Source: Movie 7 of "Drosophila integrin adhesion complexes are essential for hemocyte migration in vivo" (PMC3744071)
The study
The authors film dorsal patch hemocytes (immune cells that sit in patches under the dorsal epidermis) in living pupae and use hemocyte-specific RNAi to test what integrins and other adhesion-associated proteins do in their movement.

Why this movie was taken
It compares unwounded pupae of three genotypes, side by side: y1 v1 control (left, "yv control"), FAK RNAi (middle, "FAK (val 20)") and zyxin RNAi (right, "zyxin (val 10)"). hmlΔ-GAL4 drives GFP, and the RNAi where present, in hemocytes; GFP is shown in grey. Coloured dots and lines are overlays: cell centres marked by hand and their tracks; the colours only tell tracks apart. Spinning disc confocal, 40x objective, one frame every 2 min. Each panel has its own clock (hours:minutes after pupa formation): 03:25 to 03:53 left, 03:10 to 03:38 middle, 02:54 to 03:22 right, 28 min each. Scale bars 10 µm.

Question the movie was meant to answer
How do the hemocytes move in each genotype, and does their movement differ from the control?

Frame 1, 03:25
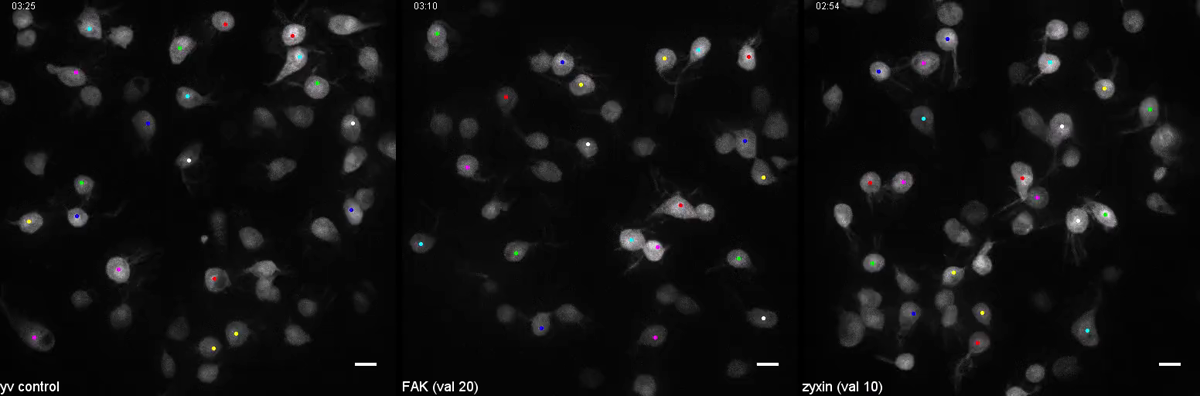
Beneath the dorsal epidermis, hemocytes, the fly's macrophage-like blood cells, have spread out as a loose population of mostly single cells. In other work, these cells become actively motile around pupariation, when ecdysone signalling rises. To crawl, a hemocyte extends actin-driven protrusions, grips the matrix through integrins coupled to actin by proteins such as talin, then contracts and releases its rear. FAK is a kinase that often promotes adhesion turnover, and zyxin binds actin at adhesions under tension. The experiment asks whether depleting either one in hemocytes alone changes how they move without a wound to attract them.

At this moment all three genotypes have compact bodies about 10 µm across, and many extend thin processes. In the zyxin RNAi close-up, some processes branch and reach one to two cell diameters, and several bodies taper into them, so neither knockdown has abolished protrusion or cell polarity. A few cells touch, but most stand apart. The processes have no common direction, as expected without a wound cue, though whether each is a leading protrusion or a trailing tail cannot be told yet. GFP shows cell shape, not adhesions or knockdown strength, and the control pupa is 15 to 31 minutes older, a possible confound. Speed and persistence remain unknown.

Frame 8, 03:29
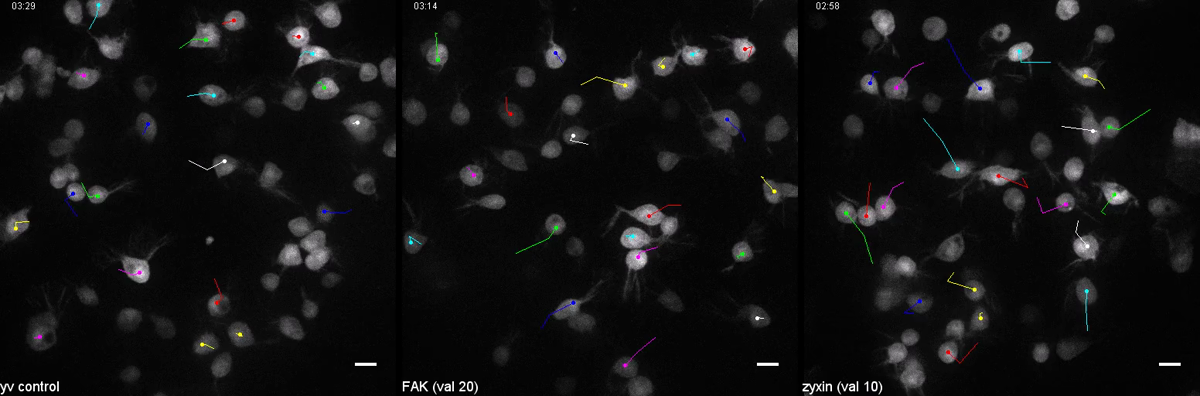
Hemocytes in all three genotypes are crawling, some of them along processes they had already extended, and the zyxin RNAi cells are so far the fastest. Over 4 min, the marked control cells are displaced by 7-8 µm on average, FAK RNAi cells by nearly 10 µm, and zyxin RNAi cells by about 15 µm, twice the control distance, with the quickest exceeding 25 µm. One guess is that, with less zyxin to reinforce actin at loaded adhesions, the grip that holds a cell back lets go sooner. Weaker grip is not an obvious route to speed, however: in this study's companion movies, hemocytes depleted of the integrin beta subunit or talin crawl more slowly than control. Two steps and the younger zyxin pupa make the ranking provisional.

Several processes can now be read as leading: one FAK RNAi cell fans processes forward and then advances along them, and a zyxin RNAi cell moves toward its long branched process. Headings differ and often bend, consistent with no shared guidance cue. Two zyxin RNAi cells converge, touch, then nearly stall, perhaps contact inhibition like that of embryonic hemocytes (PMC4398973), though one encounter cannot show it.

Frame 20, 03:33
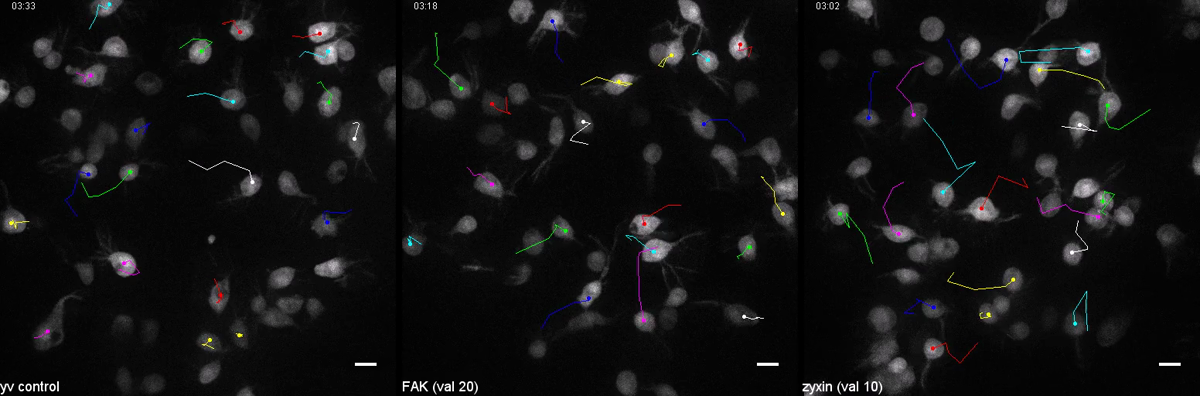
Zyxin RNAi hemocytes keep their lead, so the fast migration was not a single burst. Marked control cells again shift about 7 µm in 4 min, FAK RNAi cells about 9 µm and zyxin RNAi cells about 13 µm. The largest zyxin step, nearly 30 µm in 2 min, could be a mislinked track, but without that cell the mean is still about 12 µm. Knockdown of zyxin to this level evidently does not starve these cells of traction; weaker or shorter-lived adhesions remain a guess.

Speed is not persistence: several zyxin RNAi cells turn sharply or double back.

Protrusions predict heading in some cells. One FAK RNAi cell leaves its cluster along processes already pointing away, covering almost 30 µm in 4 min, so FAK knockdown at this level permits rapid crawling and detachment.

Contacts are transient in all three genotypes, and they end in different ways. The zyxin RNAi pair that had touched and stalled now parts: one cell leaves along a long process, roughly at right angles to the line between them, while its partner stays nearby, and their centres separate from about 8 to 16 µm. This fits contact inhibition without a head-on rebound. A second zyxin RNAi pair meets at about 03:31 and then moves off in roughly the same direction, toward one cell's branched process, so contact does not always repel.

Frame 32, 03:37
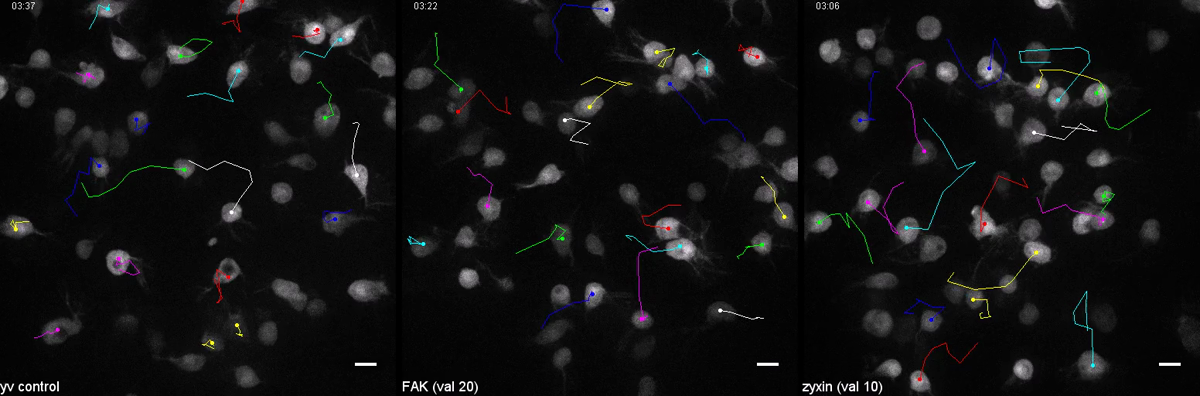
Zyxin RNAi hemocytes still move farthest: marked cells shift about 12-13 µm in 4 min, against roughly 9 µm for FAK RNAi and 8 µm for control. The repeated ranking points to a sustained difference, although age remains confounded and a few links are uncertain. Cells within each population differ widely. One control cell accelerates to cover about 25 µm along a fairly straight path, while several neighbours barely move, so control cells can also crawl fast.

Protruding and translocating are separable steps. In the control, a cell with a long process shortens it while its body creeps only about 5 µm, as if the tip gained little lasting grip. One zyxin RNAi cell first advances across the axis of its side processes, then nearly stalls with a lobed, irregular outline, so the earlier rule that protrusions predict heading is too simple.

A FAK RNAi cell travels about 24 µm to join a cluster, so contacts form as well as break. Dark, GFP-excluding compartments in two control cells are probably vacuoles, perhaps phagosomes.

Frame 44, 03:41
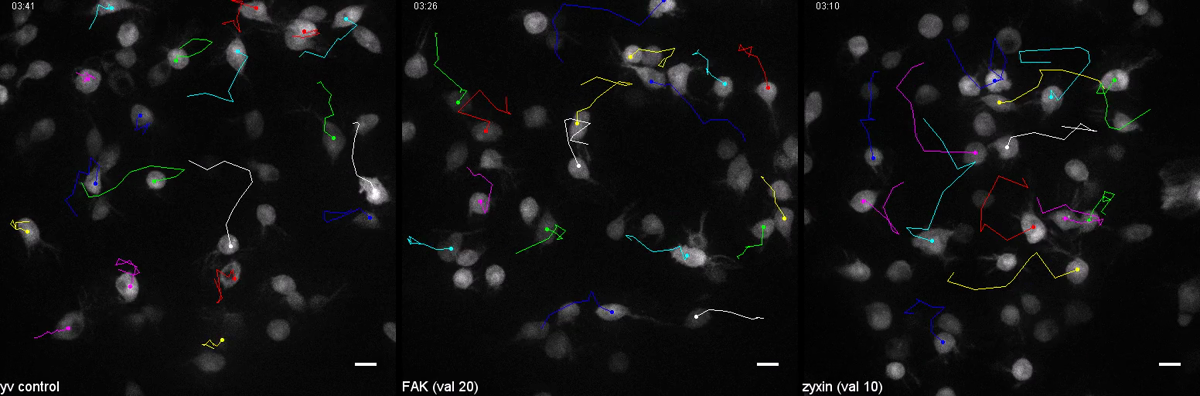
The zyxin RNAi hemocytes still crawl fastest, but the FAK RNAi cells are also pulling away from this control: mean 4-min displacement is now about 14, 11 and 8 µm for zyxin RNAi, FAK RNAi and control. FAK loss may also speed migration, though a gap this size is weak evidence: a younger control pupa in a companion movie (another genetic background) shifts about 8-12 µm per 4 min, as far as the FAK RNAi cells. Several tracks also end here.

The lobed zyxin RNAi cell that had stalled recovers. It spreads, sends thin processes to one side, and its body follows for more than 20 µm. Its pause was thus probably a repolarisation step, with new protrusions gaining enough grip to pull the cell.

Polarity remains short-lived in control cells too: the fast, straight-running one doubles back about 15 µm, consistent with spontaneous reorientation without a guidance cue.

Two FAK RNAi cells approach each other, one spindle-shaped with a long process pointing at its neighbour. Whether they attract each other or meet by chance is unclear.

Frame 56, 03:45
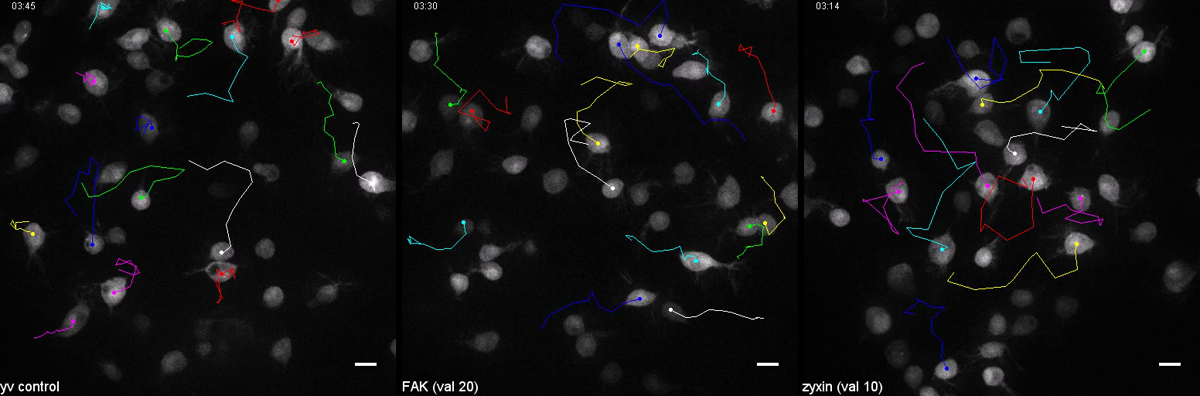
The FAK RNAi hemocytes have now caught up with the zyxin RNAi cells: mean 4-min displacement is about 11-12 µm in both, against about 8 µm in control (nearer 7 µm without one roughly 30 µm step that may be a mislink). The gap to control therefore persists, but the ranking of zyxin over FAK looks less secure, as several zyxin RNAi cells barely advance.

Zyxin RNAi cells still convert protrusion into travel. One follows its long outward process for about 19 µm. Another reverses heading and moves about 22 µm, stretching obliquely and then rounding up, consistent with rear release and contraction.

The approaching FAK RNAi pair closes from nearly 40 to about 15 µm, almost touching, as both bodies advance along the line of the spindle cell's process. Chance remains possible, but the mutual approach fits local attraction or shared matrix better than before. In control, a cell that had travelled far slows after abutting the vacuolated one, which flattens and spreads sideways; contact may hold it there.

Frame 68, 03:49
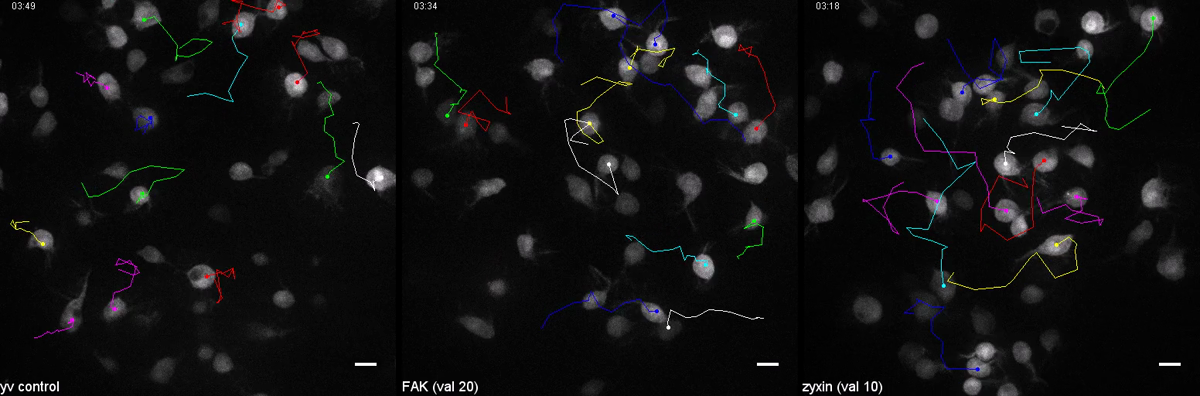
Migration slows in both knockdowns while control cells hold their pace: mean 4-min displacement is about 10 µm in zyxin RNAi, 8 µm in FAK RNAi and 7 µm in control. The ranking returns, but the gaps are small, so FAK's match with zyxin RNAi last time was probably fluctuation, and any FAK effect is modest.

One control cell shows protrusion uncoupled from travel: it grows a process about 20 µm long while its body stays put, as though its rear holds firm or its tip lacks grip. By contrast, a zyxin RNAi cell stretches toward a neighbour, travels about 14 µm and rounds up against it. Another elongates, sends a process opposite its former point and starts back.

The approaching FAK RNAi pair meets, then both slow, one having turned aside. This fits contact slowing, though two steps cannot exclude chance. In control, the cell I suggested was held by contact is no longer visible, perhaps out of focus; its vacuolated partner rounds up and shifts about 7 µm.

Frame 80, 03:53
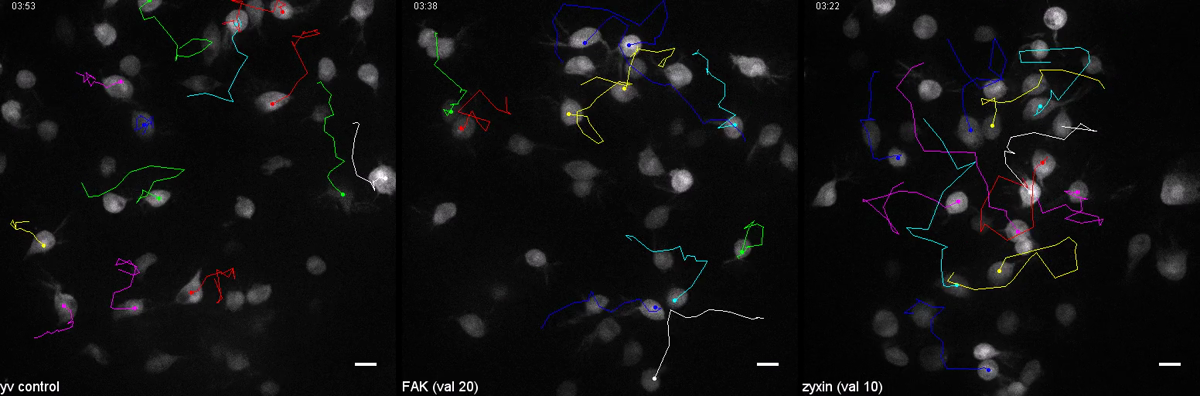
Both knockdown populations finish out-travelling this control: mean 4-min displacement is about 11-12 µm for FAK RNAi, 10 µm for zyxin RNAi and 7-8 µm for control. FAK's return to parity makes my dismissal of its earlier match as fluctuation too hasty. Control stayed steady for 28 min, whereas zyxin RNAi cells slowed from about 4.2 to 3.2 µm/min between the two halves, and those followed throughout slowed too. Cells with either knockdown can still crawl rapidly. Zyxin may help stabilise adhesions that restrain the cell. FAK needs no such explanation yet, because a younger control pupa in a companion movie averages 3.2 µm/min, the same as these FAK RNAi cells.

The elongated zyxin RNAi cell completes its reversal, following its new process for about 25 µm in 2 min and rounding up, as expected if the rear releases. The control cell instead loses its 20 µm process and shifts only about 8 µm toward newer ones, which fits poor grip at that tip.

The FAK RNAi pair separates: one cell leaves by about 25 µm while its partner stays. This fits contact repulsion, but another cell moves in beside the partner, so chance encounters remain possible.

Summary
Hemocytes beneath the pupal epidermis crawl as loosely dispersed, mostly single cells. Many extend processes, gain grip, pull the body forward and release the rear, though not every process leads. Without a wound they take bending paths and often reverse. All three genotypes did this for the full 28 min (control clock 03:25-03:53).

Control cells kept a steady mean displacement of about 7-8 µm per 4 min (2.3 µm/min along the track). Zyxin RNAi cells covered about 13-15 µm until 03:41, then about 10-12 µm. FAK RNAi cells covered 9-10 µm, rose to about 11-12 µm at 03:41-03:45, dipped at 03:49 and recovered by 03:53. Cells within each population differed widely, and individuals alternated between pausing, spreading and rapid travel.

Contacts formed and broke throughout. Neither knockdown abolished protrusion, polarity or detachment. Integrin adhesion must supply traction: in the companion movies, integrin beta or talin RNAi cells crawl at only about 0.9-1.6 µm/min. Zyxin may instead favour restraint, but this is a guess, since GFP reports shape and adhesion itself was not seen.

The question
Partly answered. Zyxin RNAi hemocytes crawl faster than the control shown, 3.8 against 2.3 µm/min (1.6-fold); their longer tracks show at 03:33 and 03:41. FAK RNAi cells average 3.1 µm/min (1.3-fold). The straightness of paths hardly differs, so the change is in speed. Each population has only a weak net drift, 11-17 µm over the movie, too small to explain the speeds.

The control matters. A second, younger control pupa in a companion movie (another background, clock 02:44-03:12) averages 3.2 µm/min, equal to FAK RNAi, so a FAK effect is not established. At matched clocks (02:54-03:12) zyxin RNAi cells still exceed that control, about 4.1 against 3.1 µm/min, but by 03:10-03:22 they are no faster than FAK RNAi cells. A zyxin effect is therefore likely but smaller than 1.6-fold, and strongest early. One pupa per knockdown, hand-marked centres, doubtful links and lost tracks prevent a firm conclusion.

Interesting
1. Protrusion and travel can uncouple. A control cell grew a process of about 20 µm by 03:49 without advancing, then lost it by 03:53, whereas a zyxin RNAi cell followed its new process for about 25 µm. Tip adhesion may decide which protrusions pull. The observation is fairly secure, the cause a guess. Image tagged talin with F-actin and measure each process's fate.

2. Contacts ended in different ways. Two FAK RNAi cells approached, met by 03:49 and separated by 03:53, and a zyxin RNAi pair touched, stalled and parted by 03:33, but another zyxin pair met and moved off together. Contact inhibition, which disperses embryonic hemocytes (PMC4398973), is possible; confidence is low with so few encounters. Compare velocity changes at many collisions with matched free-moving cells, in each genotype.

3. Some control cells contain dark, GFP-excluding compartments, clear at 03:41. Phagosomes are plausible, as pupal hemocytes later become vacuolated while clearing larval tissue (PMC3863427), and a heavy load might slow crawling. I am moderately sure they are vacuoles, but unsure of their contents or effect. Label acidic compartments and apoptotic debris, then relate load to speed.

